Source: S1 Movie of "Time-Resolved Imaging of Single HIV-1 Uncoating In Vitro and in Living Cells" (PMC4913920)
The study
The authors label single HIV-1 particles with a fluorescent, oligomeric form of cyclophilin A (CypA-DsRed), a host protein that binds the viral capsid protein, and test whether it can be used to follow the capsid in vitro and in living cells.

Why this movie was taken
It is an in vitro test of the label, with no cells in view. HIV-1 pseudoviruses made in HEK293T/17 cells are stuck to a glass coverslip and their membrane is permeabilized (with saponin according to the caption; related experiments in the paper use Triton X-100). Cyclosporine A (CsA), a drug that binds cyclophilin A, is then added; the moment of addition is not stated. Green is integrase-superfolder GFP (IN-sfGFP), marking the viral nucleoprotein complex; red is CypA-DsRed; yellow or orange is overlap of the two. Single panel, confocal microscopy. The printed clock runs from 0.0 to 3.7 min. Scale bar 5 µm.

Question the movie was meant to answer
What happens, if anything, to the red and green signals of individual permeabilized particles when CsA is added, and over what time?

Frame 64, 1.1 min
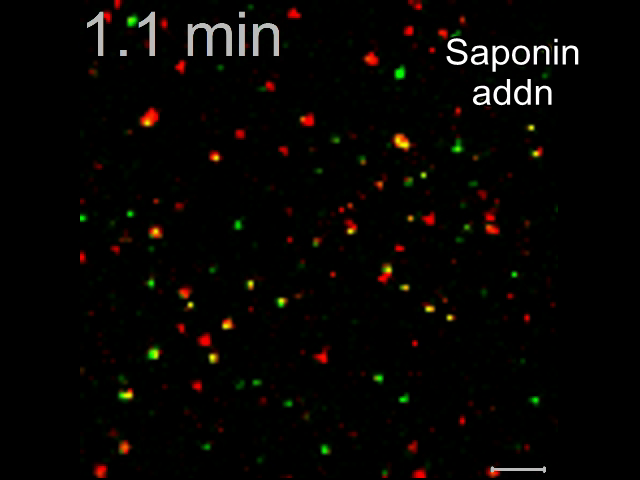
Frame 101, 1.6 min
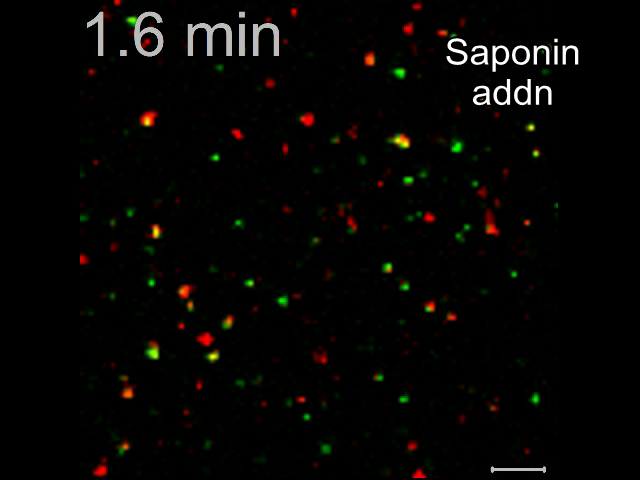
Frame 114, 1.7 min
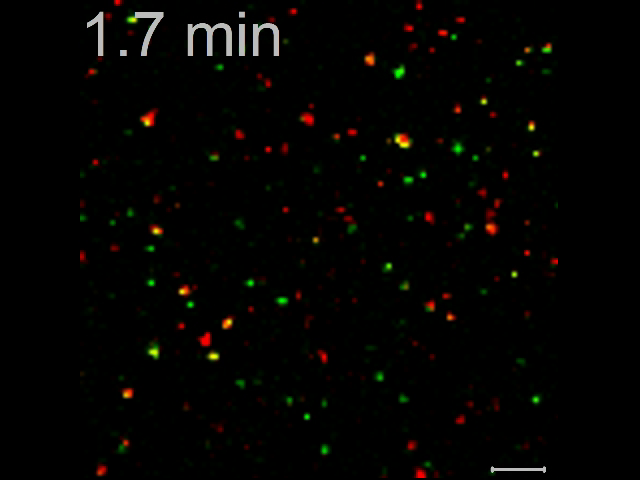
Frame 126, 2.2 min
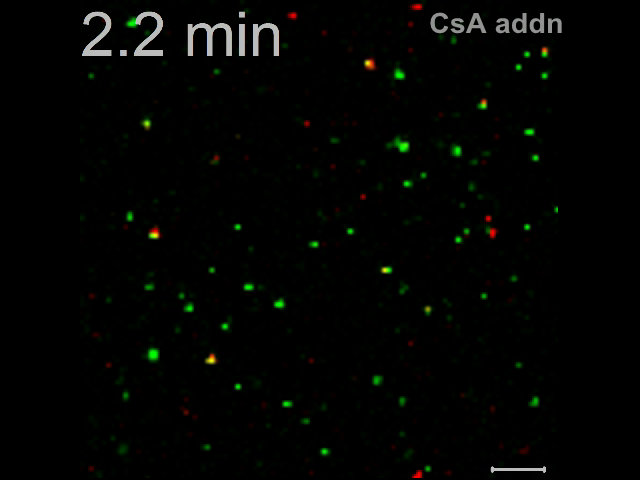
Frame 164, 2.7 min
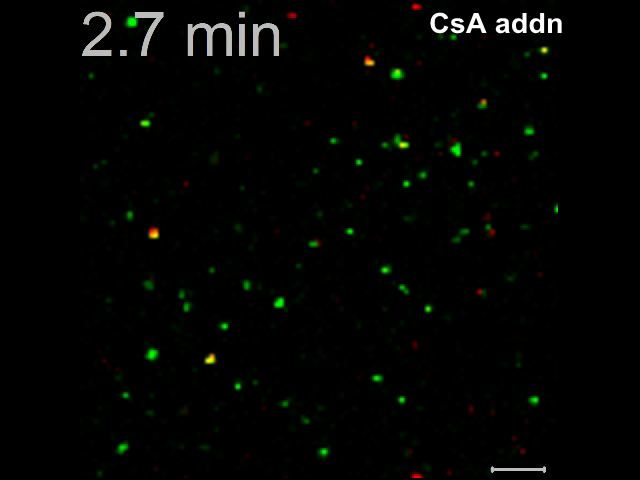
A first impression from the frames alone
CsA strips CypA-DsRed from bright and dim carriers alike while integrase stays. Seen: between 1.7 and 2.2 min most double-labelled particles, including the clustered bright one in the upper right and the brightest one in the upper left, go from CypA-DsRed-rich to integrase-dominated, with integrase still at the same sites. The upper-left one still shows a trace at 2.2 min and looks integrase-only at 2.3 min. Known: CsA occupies the CypA pocket. Inference: a particle with many bound tetramers is cleared about as completely as one with few, so release does not seem to be limited by how much label a particle carries. That fits each tetramer unbinding independently once its arms cannot rebind. It also means label loss can occur without loss of the nucleoprotein complex, so it is not by itself a readout of uncoating.

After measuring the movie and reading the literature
Drug strips capsid label from most virus particles
Across the half-minute unfilmed gap in which cyclosporine was added, 24 of 33 double-labelled HIV particles lost over three quarters of their red capsid-binding label, with no detectable bright-versus-dim difference; the paper already reports the loss, and the gap hides how fast each particle let go.

The limits come first. Testing whether tetramers leave independently needs release times for each particle, and this movie has none: the drug goes in during an unimaged gap of about 27 s between two of only 20 real images. It also has no same-field vehicle control and no capsid stain.

What is seen is clear. Of 33 double-labelled particles, 24 lost more than three quarters of their red across the drug gap; 18 of those 24 kept more than half their green, and 6 did not. Red at integrase sites fell to 0.31 of its value, against 0.97 across the comparable saponin gap, while green barely moved. Both particles named by the first reader behave as described.

Bright and dim particles are cleared to a similar extent: 14 of 17 bright and 10 of 16 dim (p=0.26), and 27 of 34 against 26 of 33 among all red spots. This is no detected difference rather than proven equality. The correlation interval for double-labelled particles runs from -0.39 to 0.26, and a 5% effect would often be missed. It also concerns completeness only; a half-time of 6 s or less would explain 5% remaining, so large differences in rate could hide. A small first-image residue among bright responders points the other way, but the test was post hoc and the second image shows none.

A minority keeps its label: 5 of 33. Closed virions are plausible by analogy, since fully enclosed virions keep the label under the drug. My own check went against that idea: three of six clean retainers had lost red after saponin, when closed ones should not.

That cyclosporine is the cause is inferred from the gap comparison and from the paper's separate control: 49% colocalization with vehicle, 7% with drug, p24 retained (Fig 1E). S5 Fig shows a single particle imaged through drug addition, with red dropping and integrase staying. So the main finding is published with this movie. The point that drug-driven label loss is not uncoating is also the authors' own; without drug, label and p24 vanish together (Fig 2C). One caution is that Fig 4D shows slightly lower p24 after 30 min of drug in cells.

The nearest outside work I opened shows cyclosporine abolishing monomeric CypA binding and rapid monomer washout (PMC6039174). Displacement repeats by measurement in one of three other movies, S6. What is left as new is only the bright-versus-dim comparison in one field, which cannot decide the mechanism.

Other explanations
1) Vehicle, mixing or wash: about 2%. For: the addition is unimaged. Against: Fig 1E DMSO; saponin addition leaves red at 0.97.
2) Focus or stage shift as main cause: about 1%. For: field shifts about 3.6 px; 6 of 24 red-losers also lost more than half their green. Against: 18 of 24 did not.
3) Bleaching as the cause of the drop: under 2%. For: slow red decline throughout. Against: the drop falls where nothing is imaged, and red hardly changes over the saponin gap.
4) Capsid falling apart: about 2% here. Against: p24 kept after CsA in Figs 1E and 2A. For: in cells, Fig 4D marks p24 in integrase spots as lower after 30 min of CsA (), while integrase is unchanged. No capsid stain in this movie.
5) Release slowed by label load, crowding or rebinding: not excluded. For: among low-late-residue responders, the bright half has an excess in the first image after the gap (median 81 units, p=0.002; dim half p=0.95), and excess fraction rises with brightness (rho 0.31, p=0.02). Against: post hoc selection; pooled bright-minus-dim interval spans zero (-0.03 to 0.08); no such excess in the second image.
6) Retainers bind in a CsA-resistant way rather than being closed: about 20%. For: 15% residual of monomeric CypA after washout in PMC6039174; my closed-virion test went against expectation: closed virions should lose less red after saponin, yet six clean retainers were at 0.99, 0.97, 0.96, 0.52, 0.45, 0.38 against a responder median of 1.02 (p=0.05, wrong direction). Against: closed virions keep label under CsA in Fig 5A, S8 Fig and PMC7693591.

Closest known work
PMC4913920 (source, opened): same movie, same claim of quick CsA displacement with IN and p24 kept. Left over: only the bright-versus-dim comparison.
PMC6039174 (opened, passages; nearest outside paper): single permeabilized HIV particles; CsA abolishes monomeric CypA binding; 85% of label leaves at 1.5 per second on washout, probably limited by buffer exchange, rest at the bleaching rate; calls CypA-DsRed binding "irreversible". Differs: monomer, washout rather than CsA release; no rate versus number bound in the passages read.
PMC7693591 (opened, passages): CsA displaces CypA-DsRed from cytoplasmic cores but not intact virions.
PMC9523699 (abstract only): theory of competitors in multivalent binding.
PMC10832047, PMC9426931 (abstracts only): capsid labels and uncoating, not CsA release.

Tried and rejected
Frame differencing for true images. Saturation check: no effect. Saponin gap as an internal addition control. Closed-virion test for the retainers: predicted less red loss after saponin; came out against (0.75 v 1.05, p=0.052; cleaned of text-hidden and faint spots, three of six fell to 0.38-0.52, p=0.05). Bright-lag test: suggestive but post hoc. Stricter double-label selections (n=26, n=24) give rho -0.20 and -0.18, neither significant. S2 is not a fair CsA repeat. A wrong coordinate for the upper-right cluster in a check was corrected in a check. Searches for load-dependent release found nothing specific. Not possible here: release times, vehicle in the same field, capsid staining.

